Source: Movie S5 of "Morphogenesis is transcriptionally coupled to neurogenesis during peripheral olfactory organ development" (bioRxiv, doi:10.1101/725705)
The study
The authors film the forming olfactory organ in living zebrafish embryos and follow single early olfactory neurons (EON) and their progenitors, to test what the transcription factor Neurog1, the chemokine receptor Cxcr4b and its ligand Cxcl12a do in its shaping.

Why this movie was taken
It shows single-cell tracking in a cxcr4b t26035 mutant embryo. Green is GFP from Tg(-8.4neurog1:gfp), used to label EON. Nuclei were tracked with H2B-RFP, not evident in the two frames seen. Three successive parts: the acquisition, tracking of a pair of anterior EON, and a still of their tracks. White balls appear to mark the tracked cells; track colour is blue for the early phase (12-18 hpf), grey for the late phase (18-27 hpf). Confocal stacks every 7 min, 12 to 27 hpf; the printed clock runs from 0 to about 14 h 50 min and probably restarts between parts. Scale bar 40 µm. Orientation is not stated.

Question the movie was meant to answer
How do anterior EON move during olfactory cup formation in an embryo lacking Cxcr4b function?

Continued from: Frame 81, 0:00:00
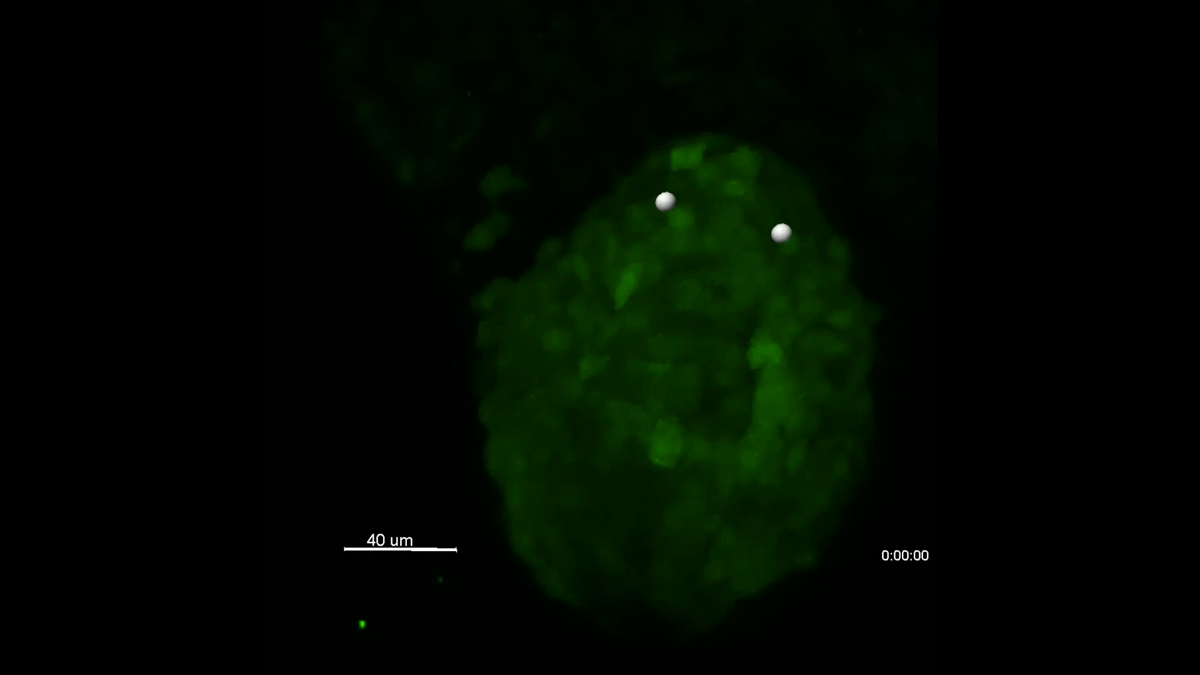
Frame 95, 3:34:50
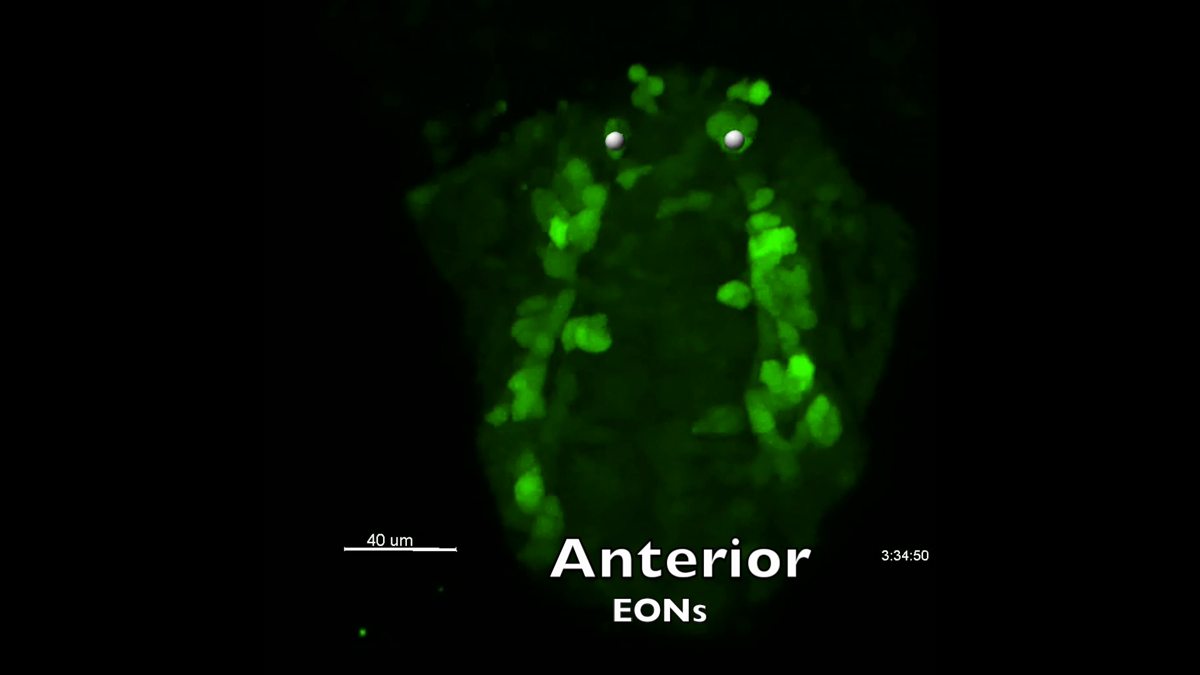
By about 15.6 hpf, both tracked cells have joined the neurogenic programme without Cxcr4b. GFP builds up around each marker from about 2:00, so they were probably chosen before their reporter was bright. They stay on opposite sides.

Neither cell moves rearward yet; both are carried forward, by roughly 22 and 33 µm. Much of this is probably bulk head movement, because the front clumps advance by a similar amount. The cell on the flank with the bright early strip also moves on its own: between about 1:01 and 1:32 it jumps almost 20 µm forward and toward the midline, around twice the shift of nearby front clumps, then slows. Active crawling or local tissue rearrangement could do this. Its partner edges outward, so their spacing dips to about 36 µm, then returns to about 43 µm.

Behind the cell that jumped, the band advances nearly 40 µm and newly bright cells fill in ahead of it. The gap thus narrows mainly because the band catches up, and net convergence by the tracked pair is not yet evident.

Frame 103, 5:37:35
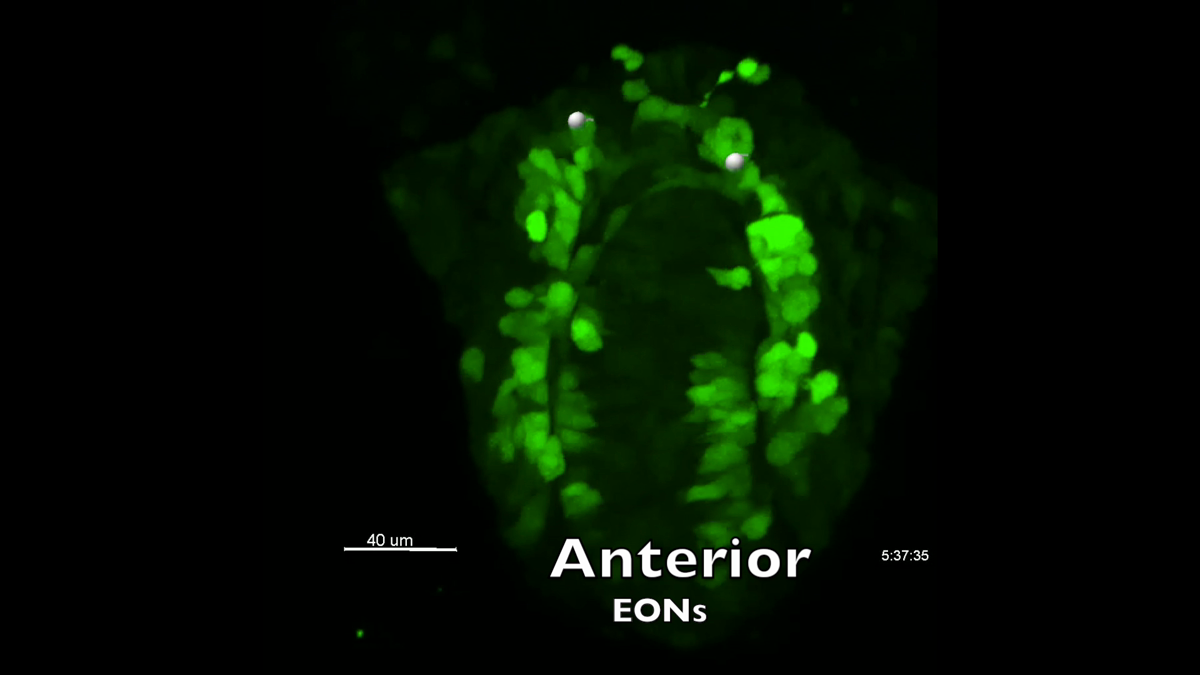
Only one of the two tracked anterior EON has turned toward its band without Cxcr4b. On the compact side, the cell reverses its earlier advance and moves about 8 µm rearward, most of it after about 4:36. The bright clump behind it edges 3-4 µm forward, so their gap closes by roughly 11 µm, which uniform drift cannot explain. Its front neighbours also move rearward, though less, suggesting a mix of group movement and individual crawling or adhesion.

On the looser side, the cell moves about 14 µm outward, further than the band's bright cell (about 8 µm), but still goes about 7 µm forward until about 5:06, then stops. Newly joined cells fill the space behind it, so the band comes to meet the cell more than the reverse. The pair is now about 58 µm apart, as expected when cells sort to opposite organs.

By about 17.6 hpf, residual guidance, adhesion or pushing by surrounding tissue remain possible causes.

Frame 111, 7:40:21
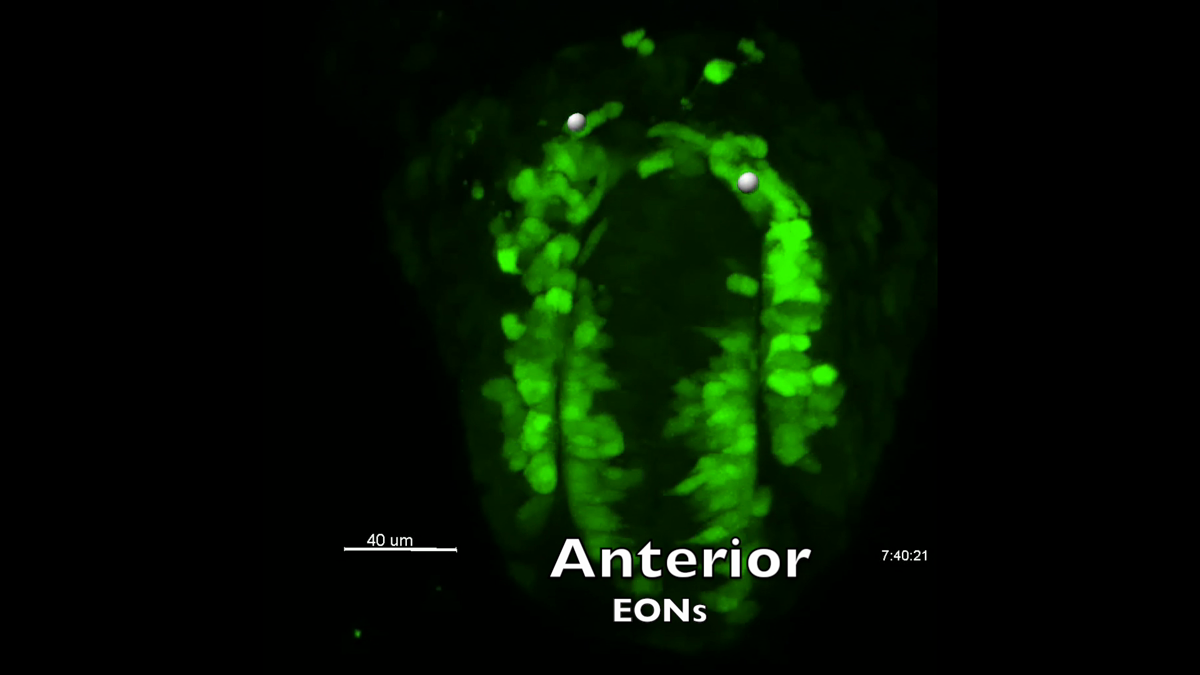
The two tracked anterior EON now behave differently without Cxcr4b. On the compact side, the cell moves steadily, about 7 µm rearward and 5 µm outward. The bright clump behind it shifts outward by a similar amount but hardly rearward, so the sideways part is probably shared, perhaps pushed by the neural tube. The rearward part closes the gap by some 6 µm, pointing to crawling, adhesion or local compaction.

On the looser side, the tracked cell's net movement is only about 1 µm. It is not isolated: a straggler ahead slides roughly 10 µm outward and rearward to reach it, stretching by 7:40. The band's very bright cell travels outward until about 6:39 and ends about 12 µm further back, so arrest is not general. The band's rear bright cell also slips about 6 µm back, so the band is not clearly shortening. The pair now sits about 65 µm apart.

In the neural tube, reporter-positive cells fill in forward on both sides. By about 19.7 hpf, no cup is evident.

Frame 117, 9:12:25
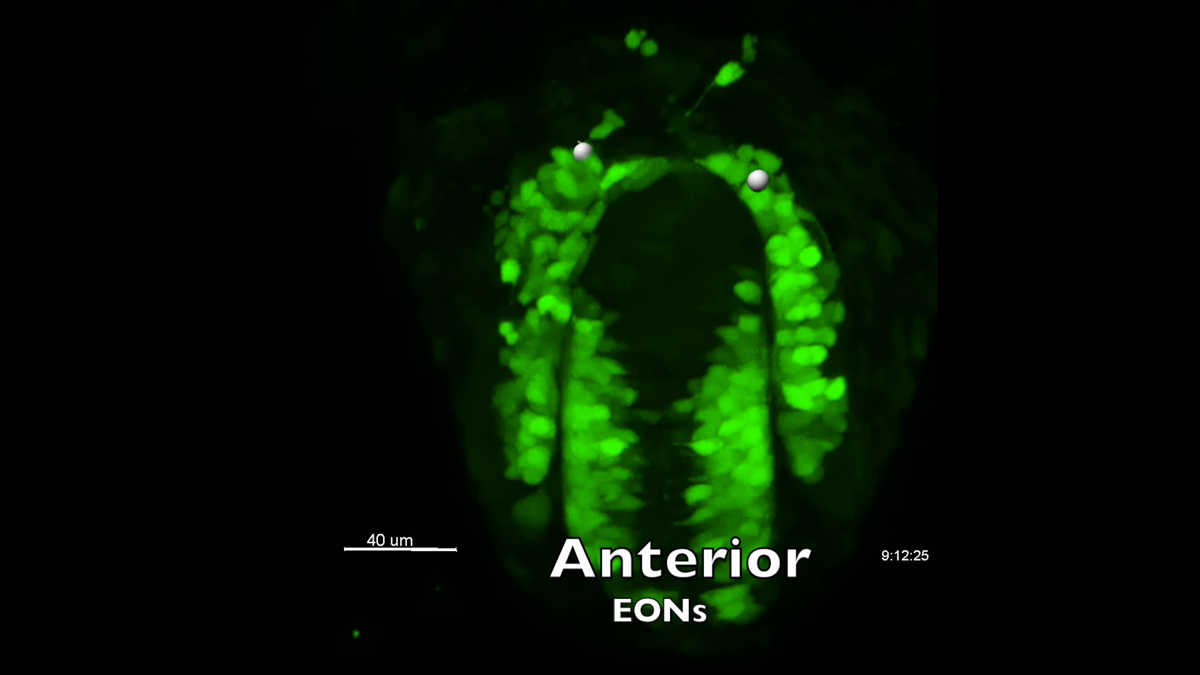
The looser side's tracked EON begins moving rearward without Cxcr4b, so its earlier arrest was a pause. It moves about 10 µm rearward, fastest before 8:11, and slightly toward the midline. Its gap to a bright cell deeper in the band closes by roughly 8 µm while the band's rear edge holds, so this is more than drift. The straggler it had met also heads rearward but only about half as far, so it falls a few micrometres behind; the two travel together loosely, and crawling or pull from the band probably dominates.

The compact-side cell now stalls lengthwise, edging forward by 8:11 and then back. Its roughly 3.5 µm outward shift matches the neural tube boundary, so it is probably carried. Bright cells behind it slip 5-6 µm rearward, while front neighbours close in. Convergence is therefore intermittent and unsynchronised.

In the neural tube, two bright cells point thin tips across the midline at each other, perhaps sisters of a midline-crossing division, though none is seen. By about 21.2 hpf, no cup is evident.

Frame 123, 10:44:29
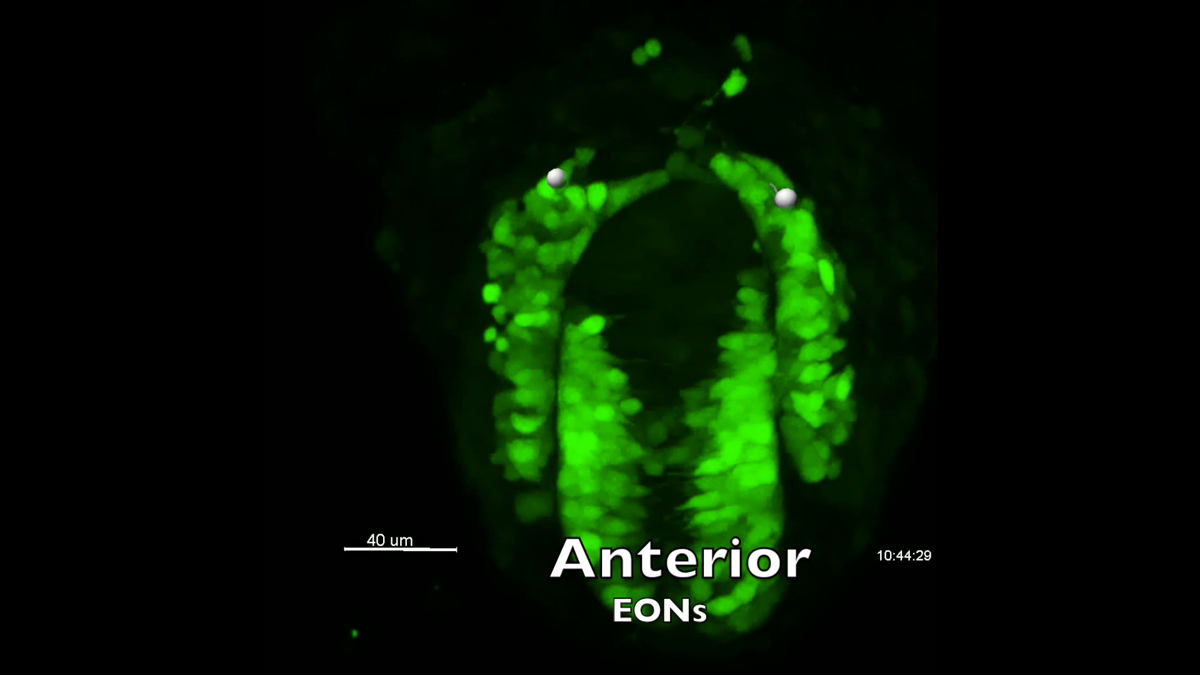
By about 22.7 hpf, both tracked anterior EON are moving outward and rearward together without Cxcr4b, ending their earlier alternation. The looser-side cell goes nearly 10 µm along each axis, mostly before 10:14. The compact-side cell barely moves until 9:43, then goes about 10 µm outward and 6 µm rearward, the rearward part mainly after 10:14. The pair now sits about 82 µm apart.

The neural tube boundary shifts outward only about 3 µm further back on the compact side and about 1 µm on the other, so pushing there is not enough. Bright neighbours in both bands also move roughly 5-8 µm outward and rearward while the rear edges hold, so the cells travel largely with their group. In normal embryos the lengthwise leg is active crawling, whereas the outward leg is mostly passive, with cells probably squeezed off the brain by converging neighbours (PMC5561127). The same split is likely here, though the movie does not report forces. On the looser side, the bright rim cell follows, rounding up by 10:44, and the straggler keeps pace with its tracked neighbour.

In the neural tube, a front cell brightens and tapers toward the midline, fitting advancing neurogenesis. No cup is evident.

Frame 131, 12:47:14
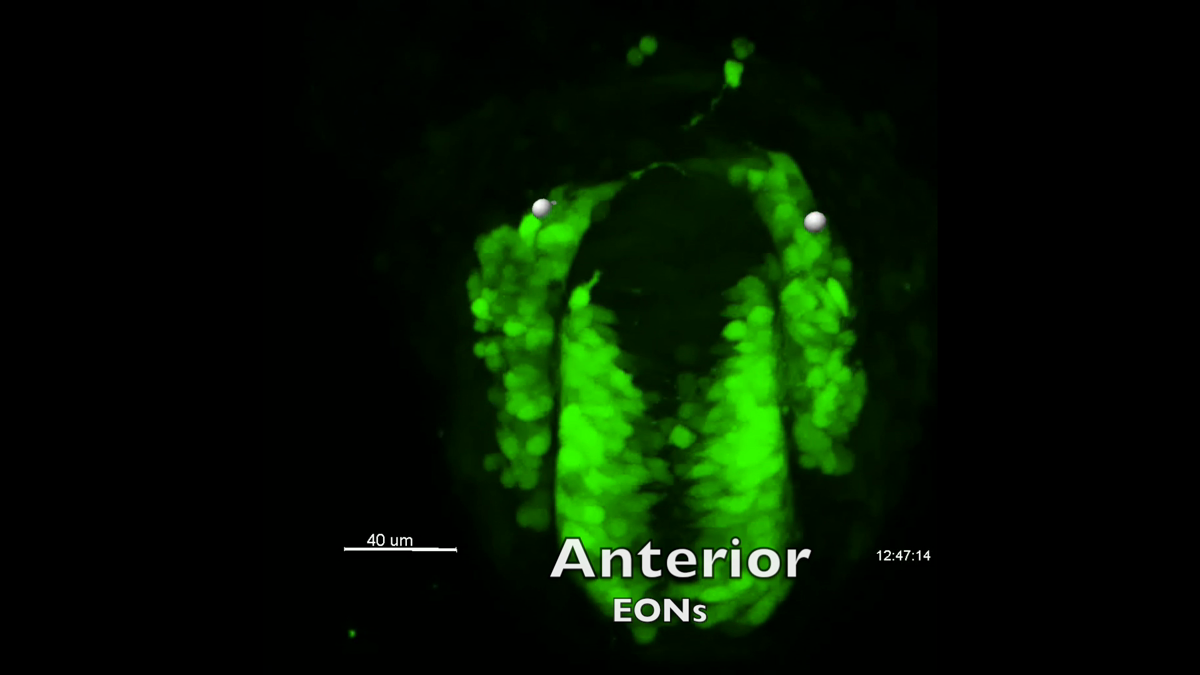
By about 24.8 hpf, both tracked anterior EON continue converging without Cxcr4b, sinking deeper into their groups, and the pair is now about 97 µm apart. The compact-side cell moves roughly 10 µm outward and 8 µm rearward, mostly before 11:46. The band's front tip hardly retreats and its rear edge holds, so the cell advances within its band. The looser-side cell goes about 11 µm rearward, fastest before 11:15, and its 5 µm outward shift comes only after 12:16. Nearby bright cells follow similar paths, so the rearward legs are probably crawling in a group held by adhesion. The neural tube boundary shifts only 2-4 µm on the compact side and hardly on the other, so pushing by the brain can contribute little to the outward legs, which may instead come from crowding neighbours or other adjoining tissue.

The rim process shows as a bright tip near the midline at 12:16, with faint strands trailing to the compact band's front, and by 12:47 it has crossed to the looser band. It therefore probably grows from a neuron on the compact side as an axon. No cup is evident.

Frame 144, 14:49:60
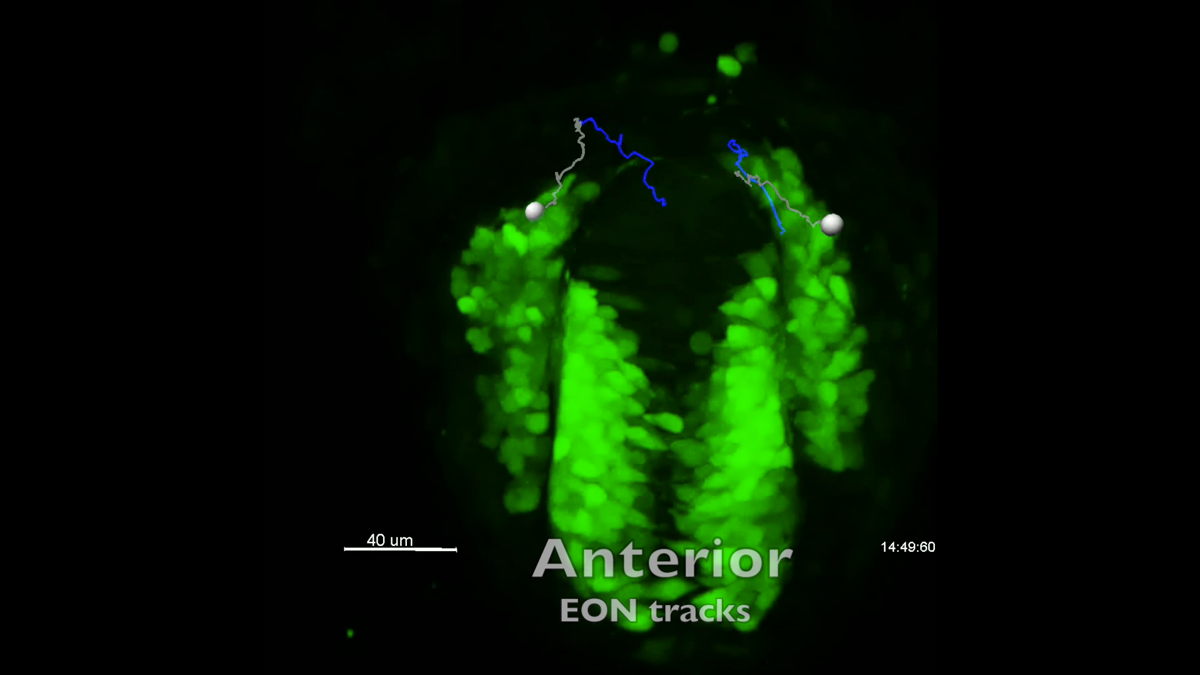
By about 26.8 hpf the tracked anterior EON have slowed, and their full paths show that convergence without Cxcr4b comes mostly late. The looser-side cell edges about 3 µm outward by 13:17 and then holds. The compact-side cell drifts some 6 µm outward, partly with its band, leaving the pair about 106 µm apart.

Before 18 hpf, both cells travel roughly 30 µm forward, one outward and the other toward the midline. Only afterwards does the looser-side cell sweep about 30 µm rearward, while its partner moves mainly outward. Each finishes near its starting lengthwise level but farther lateral.

In the same study's control film, four tracked anterior EON range at 18 hpf from about 14 µm ahead of their start to 30 µm behind it, and finish roughly 20-60 µm behind it. The long forward excursion and the missing net rearward gain here therefore fit a failure to read Cxcl12a early, although bulk head movement differs between embryos. The later leg probably relies on adhesion, residual crawling and forces from surrounding tissue. The bands remain elongated, at about 115-120 µm, and no cup is evident.

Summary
In other work, Neurog1 turns border cells into early olfactory neurons (EON), which assemble beside the forebrain; Cxcr4b reads Cxcl12a to guide them. Here neurogenesis proceeds without Cxcr4b. The neurog1 reporter is weak at 0:00 (12 hpf), and two long bands flank the central domain by about 3:00. A first neural tube cell switches it on at about 3:11 and several more by 4:07, behind a dark boundary with the bands.

The bands fill gaps and absorb stragglers from about 2:00 to 13:00, then thicken, the looser one mainly at its front. Between 8:15 and 14:50 the looser band shortens from roughly 135 to 120 µm, while the compact one stays near 115-120 µm. The same study's control bands are already about 90-95 µm at 8:15 and end as compact clusters near 85 µm beside the brain, whereas here both remain elongated and curve toward its front, with no cup evident.

The tracked anterior pair first moves forward, partly carried, then outward and rearward in bouts, mostly after 8:00, beside similarly moving neighbours. Crawling and adhesion probably drive the rearward part; in normal embryos the outward part is mostly passive (PMC5561127). None of this was tested here.

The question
Without Cxcr4b, anterior EON still move and reach their bands, but indirectly. The final track still and marked frames show both first travelling about 30 µm forward, one outward and the other toward the midline; the latter turns rearward before 18 hpf. Later, the looser-side cell goes about 30 µm rearward and 15 µm outward, its partner about 34 µm outward and 16 µm rearward. Both end near their starting lengthwise level but more lateral, widening their spacing from about 40 to 106 µm.

In the same study's control film, four anterior EON range at 18 hpf from about 14 µm ahead of their start to 30 µm behind it, and end roughly 20-60 µm behind it; one in a control carrying the rescue transgene goes about 27 µm rearward by 18 hpf. The cxcl12a mutant pair goes 45-50 µm forward by 18 hpf and stays near the front. The early forward detour therefore fits loss of Cxcl12a-Cxcr4b guidance, with later movement partly making up for it. The evidence is still two cells in one embryo, without correction for head movement, so it supports rather than proves this.

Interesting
1. The two sides converge out of step. The looser-side cell pauses from about 5:37 to 7:40 while its partner moves rearward, then starts rearward as the partner stalls. Local contacts may set the timing, or it may be chance. Confidence is moderate for the pattern and low for the cause. Tracking many EON per side, corrected for tissue drift, in several mutants and siblings would test it.

2. A thin process with a bright leading tip leaves the compact side at about 12:01, crosses the front rim by 12:46, then persists as a fainter arc. It is probably an axon led by a growth cone. Similar rim processes appear on both sides in the control from about 11:30, so it does not by itself show misrouting. Confidence is high that it exists, moderate that it is an axon and low about which neuron sends it. Mosaic membrane labelling with a growth-cone marker, compared with siblings, would help.

3. The bands shift outward as the neural tube widens, but the brain can explain only part of it. From 6:34 to 14:50 its boundaries separate by about 16 µm, nearly all on the compact side, while the tracked cells move outward about 34 µm there and 15 µm on the looser side. Squeezing by converging neighbours or traction from the evaginating eye, both proposed in normal embryos (PMC5561127), are alternatives. Confidence is moderate that brain pushing is insufficient and low about the cause. Tracking eye, brain and EON together, then ablating one tissue, would test this.

